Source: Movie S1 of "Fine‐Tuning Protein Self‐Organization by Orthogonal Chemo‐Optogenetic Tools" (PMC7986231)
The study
The authors reconstitute the bacterial cell-division protein FtsZ, a GTPase and tubulin homologue, without cells on a flat model membrane. They replace single tyrosines with a photocaged tyrosine that UV light can uncage, and test what this does to enzyme activity and assembly on the membrane.

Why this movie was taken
It is the uncaged wild-type reference. Purified WT-FtsZ-YFP-mts (FtsZ fused to yellow fluorescent protein and a membrane-targeting sequence; 0.5 µM) is on a supported lipid bilayer with 4 mM GTP and 1 mM Mg2+. Yellow is the YFP-tagged protein at the membrane, seen by TIRF microscopy. Single panel, no cells. The printed clock runs from 0.00 to 14.95 min over 300 frames, about 3 s apart. Scale bar 5 µm.

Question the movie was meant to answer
How does the protein arrange itself on the membrane over time, and does the arrangement change?

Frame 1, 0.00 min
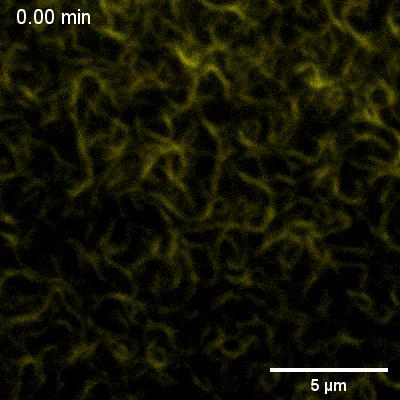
FtsZ, the tubulin-like GTPase that forms the bacterial division ring, is here building filaments on a flat bilayer with no cell around it. GTP-bound subunits join head to tail, and each interface completes a GTPase site. Hydrolysis weakens that contact, so filaments can gain subunits at one end and lose them at the other, which is treadmilling. The membrane-targeting sequence stands in for the anchors FtsA and ZipA, and YFP reports protein held within TIRF range of the membrane. In other work with this construct, at low Mg2+ and with ample GTP, curved filaments treadmill into rotating rings about a micrometre across. This uncaged wild type sets the baseline for judging the tyrosine-caged mutants.

Assembly is already under way at clock zero, so nucleation came before the recording. FtsZ forms a loose mesh of curved strands, some several micrometres long, with hooks, arcs and a few nearly closed loops about 1 µm wide, separated by membrane with little protein. The strands are probably overlapping filaments or thin bundles, since TIRF cannot resolve single protofilaments. The curvature fits FtsZ's intrinsic bend, but ordered rings do not yet dominate. One frame cannot show treadmilling or rotation; the coming frames must test whether the loops persist, multiply or turn over.

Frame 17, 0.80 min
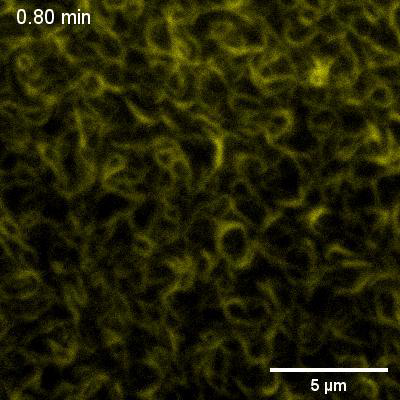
FtsZ is rebuilding its network within tens of seconds while adding more polymer to the membrane. The long strands seen at the start break up or are replaced. Shorter arcs, hooks and loops now fill much of the formerly sparse membrane, and mean membrane YFP has risen by roughly 60%, so net recruitment is strong.

Near the middle, an arc bends around a bare patch by about 0.55 min and is a nearly closed ring, roughly 1.5 µm across, by 0.80 min. A smaller ring, about 1 µm wide, keeps its place throughout while its neighbours rearrange, so closed loops may outlast open strands. One bright cluster also grows, probably from stacked filaments or an aggregate.

GTP-driven subunit exchange, with growth at one end and loss at the other, would explain such fast remodelling, and intrinsic curvature would favour closure. Filaments sliding or detaching and rebinding could contribute; consistent rotation is not yet shown.

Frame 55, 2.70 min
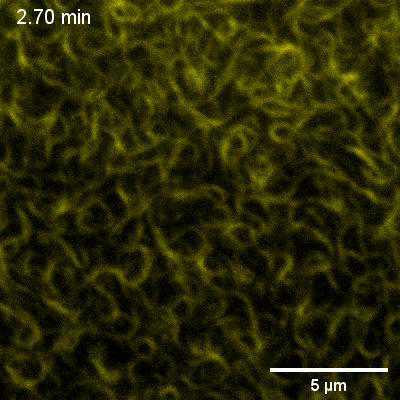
FtsZ keeps rebuilding its network without settling into stable rings. Most of the strands visible at 0.80 min have been replaced, and curved strands now cover the membrane more evenly, with fewer large bare patches. Membrane YFP rises by about a quarter while individual filaments are little brighter, so extra protein is probably going into more polymer rather than thicker bundles.

The ring near the middle tightens to about 1 µm by 1.45 min, and a loop or hook stays near that site to 2.70 min, though its identity is uncertain in such a crowded mesh. Another ring that is clear at 2.40 min has loosened by 2.70 min. Closure therefore looks reversible, and my idea that loops outlast open strands has only mixed support.

The bright cluster fades by about 1.45 min and is gone by 1.75 min, which argues against a stable aggregate and for transiently stacked, exchanging filaments. GTP-driven treadmilling probably powers this turnover, but no single ring here has a bright stretch that can be followed clearly around it.

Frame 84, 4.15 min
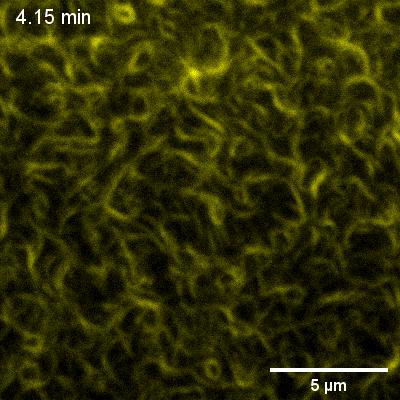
FtsZ now exchanges nearly all of its pattern while adding only a little polymer. Membrane YFP rises by about 12%, yet few strands from 2.70 min can be recognised at 4.15 min, and the strand pattern loses half its correlation with itself within about 20 s. Recruitment therefore still exceeds loss slightly, with GTP hydrolysis probably paying for the turnover.

Closed loops differ in lifetime. Right of centre, a wide loop tightens into a small ring by 2.95 min. It and a neighbouring ring about 0.8 µm across fade after 3.20 min, and neither is recognisable by 3.40 min. A similar ring near the upper edge stays in place from about 3.20 to 4.15 min while the strands around it change. That partly revives the idea that compact closure prolongs survival: a closed track could keep treadmilling subunits circulating in place. Open arcs still dominate, however, so ordered rings are a minority. No ring here shows a clear sense of rotation.

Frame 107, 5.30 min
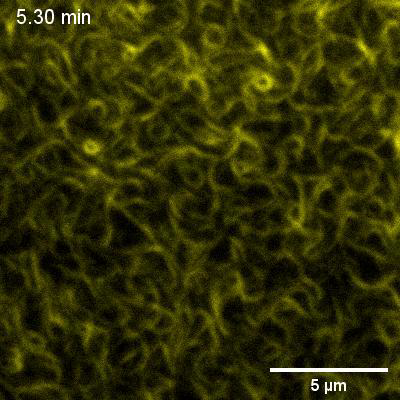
FtsZ is now winding some filaments into compact rings while the rest of its network keeps turning over. Right of the midline, in the upper part of the network, a faint patch at 4.90 min becomes a bright comma-shaped swirl with a trailing arm by 5.10 min and a ring about 0.8 µm across by 5.30 min. To the left, a small loop visible at 4.90 min brightens into a similar ring. Such a swirl is what a treadmilling tip would produce by following its intrinsic curvature until it meets its own track, and the brightness probably reflects extra turns or filaments sharing it. The open side of the comma turns clockwise, as displayed, by roughly 60° between 5.00 and 5.30 min, about 3° per second. That is the first directional motion I can follow, and clockwise is the sense reported for rings of this construct in other work [PMC5979038].

The upper-edge ring fades by about 4.70 min, so compact closure delays turnover rather than preventing it. Open strands can also last: a long strand right of centre stays recognisable from 4.15 to about 4.70 min before breaking up. Overall YFP signal changes little, so this looks like rearrangement more than net recruitment.

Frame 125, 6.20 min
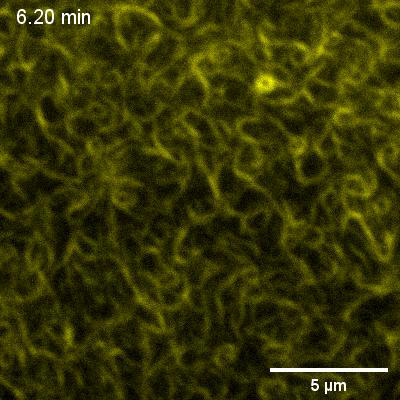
FtsZ now shows that compact rings formed at the same time can meet opposite fates. The ring right of the midline persists for the whole interval and its YFP excess grows by roughly 40% from 5.40 to 5.90 min, its centre almost filling in before the hollow reappears by 6.05 min. Meanwhile a bright strand just above reaches the ring at about 5.60-5.75 min, then thins as the ring brightens. The ring has probably captured this filament, although direct recruitment from solution could also contribute. Its brighter side moves clockwise by about 120° between 5.45 and 6.20 min, near 3° per second, or about 15 nm/s along the track. Directional turnover around a closed track, rather than a fixed ring, is what treadmilling predicts, and other work reports 20-35 nm/s for wild-type rings [PMC5979038, PMC9385671].

The ring on the left gains no obvious feeder strand. It loses its hollow by about 5.55 min, survives as a dimming spot, and is lost among strands by about 5.90 min. Survival may therefore depend on continued supply as well as closure. Elsewhere, an arc below and right of the bright ring extends around bare membrane from 5.90 min and nearly closes into a loop about 1.2 µm across by 6.20 min. Most other strands turn over while membrane YFP rises by about 14%, so recruitment is still ahead of loss.

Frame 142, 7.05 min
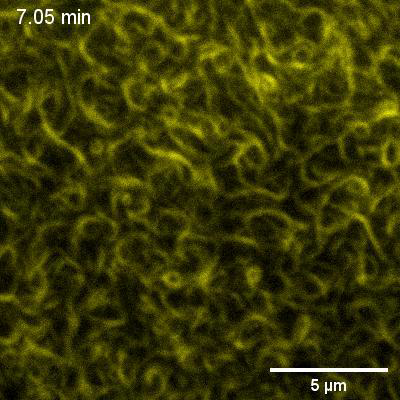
FtsZ now takes apart its most persistent compact ring while winding new ones elsewhere. The ring right of the midline is brightest at about 6.50 min, then loses roughly 40% of its YFP excess over the next half minute, opening into a hook by 6.90-7.00 min and leaving only a diffuse loop among strands running alongside it. It had stayed closed for about a minute and a half, so filament capture probably prolonged its life without stabilising it. As it opens, its bright stretch still travels clockwise, by about 120° between 6.45 and 7.00 min. A ring that keeps treadmilling but is no longer resupplied would lose its trailing side and open in this way, though unwinding into the neighbouring strands could add to the fall.

Just below, an open hook at 6.60 min curls into a swirl about 1 µm across by 6.90 min, with curved arms still joined to it at 7.05 min. Treadmilling tips following their intrinsic curvature would produce this. Small rings also appear in the lower half, while one toward the right tightens by 6.75 min, turns clockwise at a few degrees per second, and reopens by 7.05 min. The wide loop that had nearly closed at 6.20 min opens soon afterwards. Closure therefore remains reversible even for rings that rotate. Membrane YFP rises by a further 8%.

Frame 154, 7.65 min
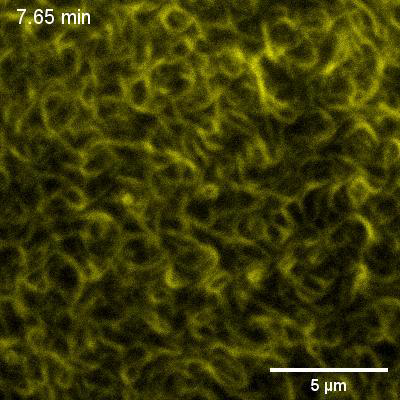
FtsZ is redistributing polymer between compact rings and open bundles, with little change in total YFP signal. The diffuse remnant of the long-lived ring straightens after 7.15 min and becomes a bright, nearly straight strand about 2 µm long by 7.45-7.55 min. This favours unwinding over wholesale detachment as the ring's fate, although neighbouring filaments probably joined the bundle too. Lateral association could hold filaments straighter than their intrinsic bend.

The swirl just below loosens into an arc by about 7.25 min and then holds only an irregular loop beside a descending strand. Meanwhile, toward the right, the ring that had reopened by 7.05 min is now a broad arch with a long tail; it tightens from 7.15 min and recloses at the same site, about 0.9 µm across, by 7.45 min. A ring site can therefore open and close again, with treadmilling filaments winding back onto the curved track and the tail as a possible supply. Curved strands still approach it at 7.65 min, when its outline is already less regular. Its bright side hardly moves in this interval, so rotation is not evident while it is fed from the side.

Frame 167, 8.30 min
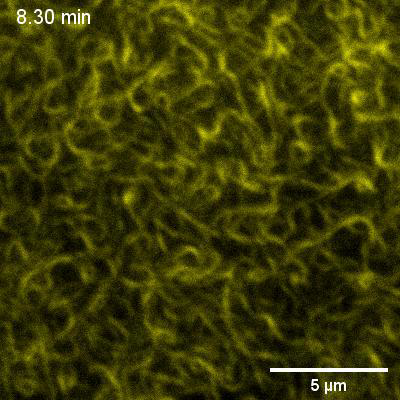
FtsZ keeps cycling polymer between open strands and compact rings, with little net change in membrane-bound YFP. The straight bundle that replaced the long-lived ring leaves its upper junction, and its upper end retreats about 1 µm in roughly 35 s, near 30 nm/s. From about 7.95 min its lower end advances along the same line by about half a micrometre. Loss at one end and gain at the other, at the speed reported for this construct [PMC5979038], is what treadmilling of a bundle with shared polarity would look like, though overlapping filaments could also detach one by one.

The ring completed at 7.45 min loses its hollow by 7.85 min and merges into a bright, open bundle, so its approaching strands did not keep it closed. Above it, a new ring about 0.6 µm across emerges from a bright patch by 8.10 min, then shrinks to a bright spot beside a strand by 8.30 min. Another small ring, clear at 8.00-8.20 min, is lost by 8.30 min.

Lower right, a short arch becomes continuous with a strand about 3-4 µm long, probably by growth or joining.

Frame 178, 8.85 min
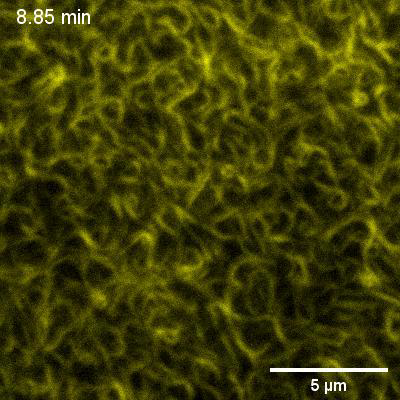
FtsZ is unwinding one compact ring while bending other filaments into new loops, with no clear net change in membrane-bound YFP. Right of centre, a small hook closes into a ring about 0.7 µm across by 8.60 min, gains a trailing arm by 8.75 min, and is an open arch with a descending strand by 8.85 min. Just below and to its right, another small ring appears by about 8.60 min, where a long strand has dissolved, and persists.

In the sparser lower region, a curved strand arches over from 8.50 min, while a separate right-hand arm about 2 µm long becomes visible along its whole length within seconds, by about 8.65 min. The two meet by 8.70 min and nearly enclose a loop about 2 µm across by 8.75-8.85 min, beside a second wide outline. That is faster than the 35-60 nm/s reported for ring rotation and filament growth of this construct [PMC5979038], so fresh attachment and filament joining better explain the arm than tip growth does.

The long lower-right strand loses its left-hand tail but keeps its arch. The bright spot above persists and appears slightly hollow again, suggesting a tight ring near the resolution limit that can loosen. No ring here has a bright stretch that clearly travels around it.

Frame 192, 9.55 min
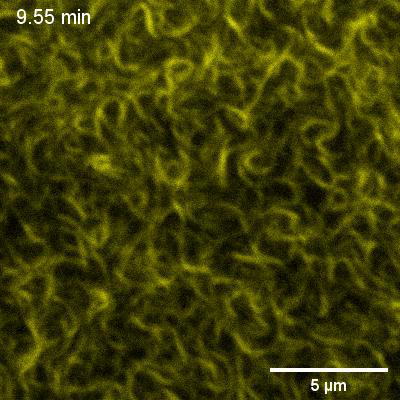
FtsZ keeps winding open strands into curls and opening them again while membrane-bound YFP stays roughly constant. Near the centre, a strand present at 9.20 min bends into a hook and by 9.55 min is an incomplete swirl about 1 µm wide, as expected if a treadmilling tip follows its intrinsic bend. To its right, a C-shaped arc closes into an oval loop by about 9.45 min, then reopens into a hook with a descending arm.

Straight polymer also forms: a bright bundle over 1 µm long appears beside the swirl by 9.30 min and persists, dimmer, at 9.55 min. Above it, a bright stretch advances down a curved line at roughly 30-40 nm/s from about 9.30 min and meets a strand already lying ahead of it, so that by 9.50-9.55 min one continuous track runs for about 3 µm. Growth at treadmilling speed is enough to close that gap; end-to-end contact or overlap then makes the track look continuous.

The small ring right of centre is recognisable nearly a minute after it appeared, whereas the tight bright spot above and the wide lower loop are lost. Lifetimes therefore remain variable.

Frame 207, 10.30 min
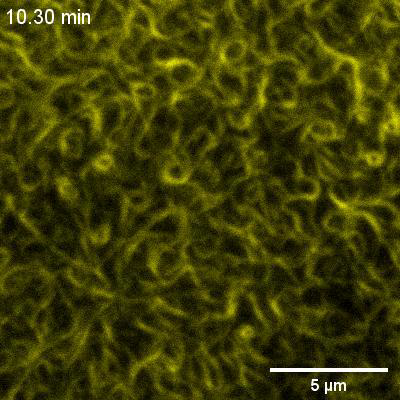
FtsZ now holds several compact rings at once, so closure has become more frequent, though open strands still dominate and membrane-bound YFP changes little. Near the centre, a cup-shaped arc with an attached tail narrows and curls inward and becomes a bright ring about 1 µm across by 10.30 min. Toward the right edge, a ring about 0.6 µm wide forms beside a descending strand by 10.05 min and brightens. Both fit filaments winding onto a curved track, with the adjoining strands as a possible supply. The bright stretch of the right-edge ring probably circulates clockwise late in the interval, though the ring is close to the resolution limit.

The hook right of centre sharpens into a kink, then gives way to an oval loop by 10.20 min, by curling or by replacement. A compact ring on the left lasts throughout, whereas the central swirl never closes stably and is lost by about 10.05 min. The long-lived small ring right of centre survives until then too, roughly 1.4 min in all, before bright converging strands occupy its site. Compact rings are therefore longer-lived than many arcs but still dynamic.

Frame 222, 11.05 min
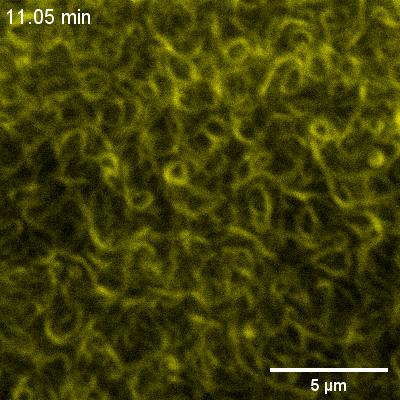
FtsZ is concentrating polymer into a few compact rings while long strands form and dissolve around them, and membrane-bound YFP changes little. Right of centre, the oval loop from 10.30 min becomes a swirl by 10.55 min and a bright, closed ring about 0.9 µm across by 10.70 min, then tightens to about 0.7 µm and dims by 11.05 min. A straight bundle above it loses most of its brightness by 10.55 min, and a thinner strand then curves down toward the ring. That timing allows filament transfer, but recruitment from solution is equally possible.

Below the ring, separate strands become a continuous track about 3 µm long by 10.90-11.05 min, probably by alignment or joining.

The central ring survives the whole interval although it looks cup-shaped around 10.70-10.80 min before closing again, so a ring can gap and reseal without being lost. Its bright crescent keeps to nearly the same side until 11.05 min, so rotation is not evident here even though the ring persists; steady feeding at one side could hold the pattern in place. Near the right edge, a small ring loses its visible hollow by 10.70 min but stays as a spot, which suggests tightening near the resolution limit.

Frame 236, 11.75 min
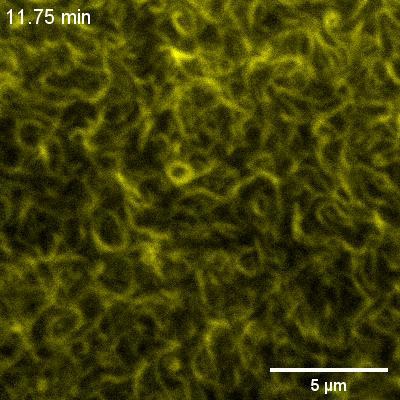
FtsZ now keeps one compact ring going while others unwind or become straight bundles, with little net change in membrane-bound YFP. The central ring, first closed at 10.30 min, gains about 40% in YFP excess between 11.00 and 11.20 min, gaps on its right side at 11.15-11.30 min, gains a short arm there by 11.40-11.50 min, and is closed again by 11.65-11.75 min with a strand still attached. Its bright arc and gap turn clockwise at 2-5° per second between 11.10 and 11.60 min. A gapped ring can therefore reseal while it rotates, probably by curved growth or by capturing the adjoining filament.

The ring right of centre gains a long strand on its left by 11.40-11.50 min, yet opens into a hook by 11.75 min; contact with a possible feeder therefore does not guarantee survival. The tight spot near the right edge keeps its brightness until about 11.40 min, reopens into a faint small ring by 11.55-11.60 min, and is then lost among strands.

Left of the central ring, two small loops give way to a bright, straight bundle by 11.30 min, which dims by 11.75 min. Unwinding and lateral association would explain this. A strand junction near the top brightens from 11.30 min, probably through filament overlap.

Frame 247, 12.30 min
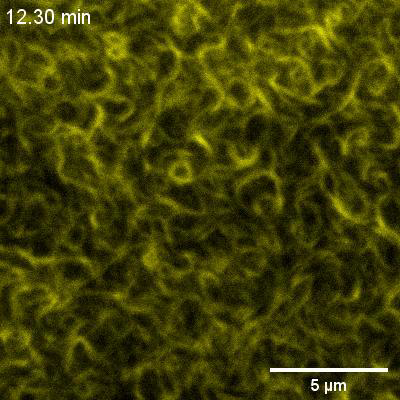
FtsZ keeps its central ring intact while the network around it is replaced, with little change in membrane-bound YFP. The ring, first closed at 10.30 min, now has a two-minute history including gaps, and is closed but somewhat dimmer. Its right-hand arm is still present at 12.10 min and largely gone by 12.30 min without the ring opening, so a visible feeder is not needed, at least briefly; subunits recycling around the track or arriving from solution could sustain it.

The bright junction near the top separates into two curved strands by 12.30 min, which favours crossing or loosely associated filaments over a fixed branch. Just above and right of the ring, the lower end of a descending strand brightens by 12.10 min. The front of this bright segment then advances about 0.6 µm in 15 s, roughly 40 nm/s, while the thinner strand behind it fades. Growth in front with loss behind is the signature of treadmilling, at about the speed reported for this construct [PMC5979038]. A cup-shaped arc also sharpens nearby, and two small loops, one directly above the other, appear at upper left.

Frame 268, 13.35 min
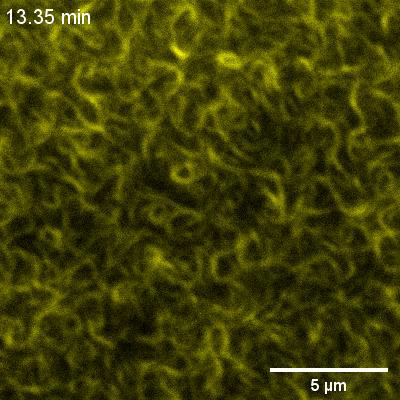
FtsZ again opens and reseals its central ring, now about three minutes after it first closed. A bright stretch builds on the ring's upper side by 12.50 min and shifts clockwise to its right side between about 12.65 and 13.00 min. At 13.00-13.20 min the ring becomes dim, distorted and gapped where strands meet its upper right side, and it is nearly closed again at 13.35 min with that contact reduced. Subunit turnover and capture of the touching filament could both maintain this curved track, so the ring is probably a persistent pattern rather than a fixed set of subunits.

Of the two stacked loops at upper left, one fades by about 12.60 min; the other remains a small ring until about 13.00 min and is lost by 13.20 min. In the lower part, a hook at 12.65 min curls over and closes by 13.00 min into a tailed loop that is still present at 13.35 min, as expected if a growing filament follows its bend back onto itself.

The bright segment near the ring keeps advancing along the same line until about 12.50 min, dims, and falls into line with strands forming behind and ahead of it, so the whole looks like one strand about 3 µm long. Treadmilling accounts for the segment's movement, while growth or attachment of neighbours accounts for the length. Membrane-bound YFP changes little.

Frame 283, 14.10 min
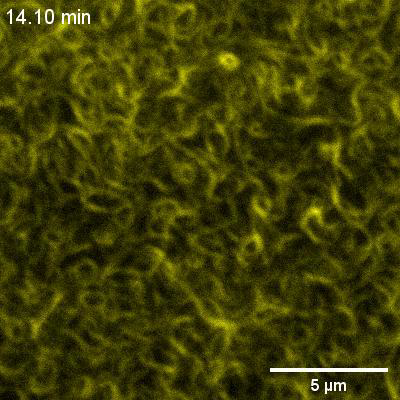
FtsZ is losing polymer from its long-lived central ring while consolidating new compact rings elsewhere. From about 13.60 min the central ring dims and broadens, and by 14.10 min only a faint, diffuse ring remains at the same site. Unlike the earlier ring that unwound into a bright strand, it leaves no obvious bundle, so gradual net subunit loss or loosening into several wider turns is more likely. Even a ring that reseals repeatedly therefore probably needs continued subunit supply.

Near the top, a bright oval patch stays in place and resolves into a rounder ring about 0.7 µm across by 14.10 min. Lower centre, two wide loops give way to a narrow hook by 13.70 min and a small tailed ring by 13.85 min, while to its right a strand curls into a bright hook. Treadmilling along curved filaments would explain both.

A diagonal strand becomes continuous over about 4 µm, probably by joining, and replaces the tailed lower loop. Membrane-bound YFP changes little. The new rings show no clear sense of rotation in this interval.

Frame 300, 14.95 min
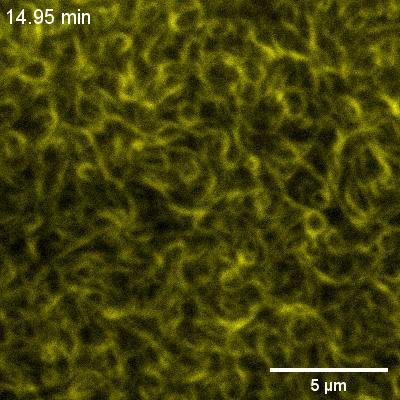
FtsZ ends the recording still remodelling: a dynamic curved network with a minority of compact rings, and membrane-bound YFP only about 5% higher than at 14.10 min. Continued turnover suggests that GTP is not yet limiting after 15 min.

The ring near the top is still hollow at 14.40 min, fills to a spot by about 14.60 min, and dims steadily; by 14.95 min only a weak spot remains, at the start of a curved strand that joins it from about 14.80 min. Tightening with gradual subunit loss would explain this, but unwinding into that strand cannot be excluded. Meanwhile the hook right of centre closes by about 14.40 min into a ring roughly 0.8 µm across and persists, tailed, to the end. Above it, another ring appears by 14.65-14.80 min.

The faint central ring reads as a small ring inside wider arcs at 14.80 min and a loose swirl at 14.95 min, which favours loosening into wider turns over complete loss. Treadmilling on curved filaments, with joining and exchange, explains most of this remodelling, although these last rings do not themselves show a clear rotation.

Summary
FtsZ subunits bind GTP and join into curved filaments, which the targeting sequence holds on the bilayer. In other work, hydrolysis drives treadmilling of these filaments, with gain at one end and loss at the other. Here, assembly had begun before 0.00 min, when a loose mesh of long strands and a few loops left much membrane sparse. Membrane YFP then roughly tripled, fastest in the first minute and nearly level after about 9 min. Throughout, the mesh was rebuilt: its pattern lost half its correlation with itself in about 20 s. Arcs repeatedly closed into rings 0.6-1.2 µm across, then opened, tightened to a spot, straightened or faded. One ring stayed closed from about 5.30 to 6.80 min, opened, and had unwound into a straight bundle by about 7.5 min. A central ring closed at 10.30 min, gapped and resealed, and loosened after 13.60 min. Where a bright stretch could be followed it usually moved clockwise, as displayed, at about 2-5° per second, and some straight segments advanced along their own axis at 30-40 nm/s. Both fit treadmilling, helped by joining and exchange. Remodelling continued at 14.95 min, so GTP was probably not exhausted.

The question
FtsZ arranges itself as a dense, dynamic mesh of curved strands, with compact rings always a minority. The arrangement changes in three ways. The membrane fills, from sparse at 0.00 min to crowded by about 5-9 min. Clear rings become roughly twice as common after about 4 min, with dips and recoveries, but never form a lasting lattice. And strands and rings turn over throughout. Direction is visible: the ring of 5.00-7.00 min turns clockwise at about 3° per second, and the central ring does so at 11.10-11.60 min, though at other times its bright side stays put. Other work reports clockwise rings at 20-35 nm/s for this wild-type construct [PMC5979038, PMC9385671]. In the same paper's movie without a UV mark, which from its content is the caged mutant, the membrane fills from empty into aligned bundles with few rings, and the pattern persists much longer (correlation after 30 s about 0.5-0.8, against 0.3-0.5 here). Fast turnover and rings therefore go together in the uncaged protein. Unresolved filaments, unassembled protein near the membrane or focus drift could contribute to the rising signal between strands.

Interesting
1. The central ring gaps and reseals (11.15-11.75 and 13.00-13.35 min), turning clockwise during the first episode. This suggests a persistent track with replaceable subunits. I am fairly confident of the resealing and of the rotation then, less so of subunit replacement. Sparse single-molecule labelling or photobleaching of single rings would test it.

2. Small rings sometimes lose their hollow and become a spot. Some then fade or merge into strands (5.55-5.90 and 14.60-14.95 min), but others regain a hollow (8.75-8.85 and 11.55-11.60 min), whereas the long-lived bright ring unwound into a bundle (7.05-7.55 min). Tightening may therefore be a reversible state rather than a route to disassembly. Confidence is low, because the spots approach the resolution limit. Super-resolution imaging, with Mg2+ or GTPase rate varied, could show whether curvature changes before loss.

3. Long tracks form in two ways. Some arise when a bright segment advances at 30-40 nm/s into line with strands already there (9.30-9.55 and 12.10-12.50 min), which treadmilling can explain. Others show an arm about 2 µm long within seconds (by 8.65 min), which it cannot, so filaments probably land or brighten along their length. The first is moderately certain, the second less so. Subsecond two-colour imaging of separately labelled filaments would distinguish growth, joining and landing.

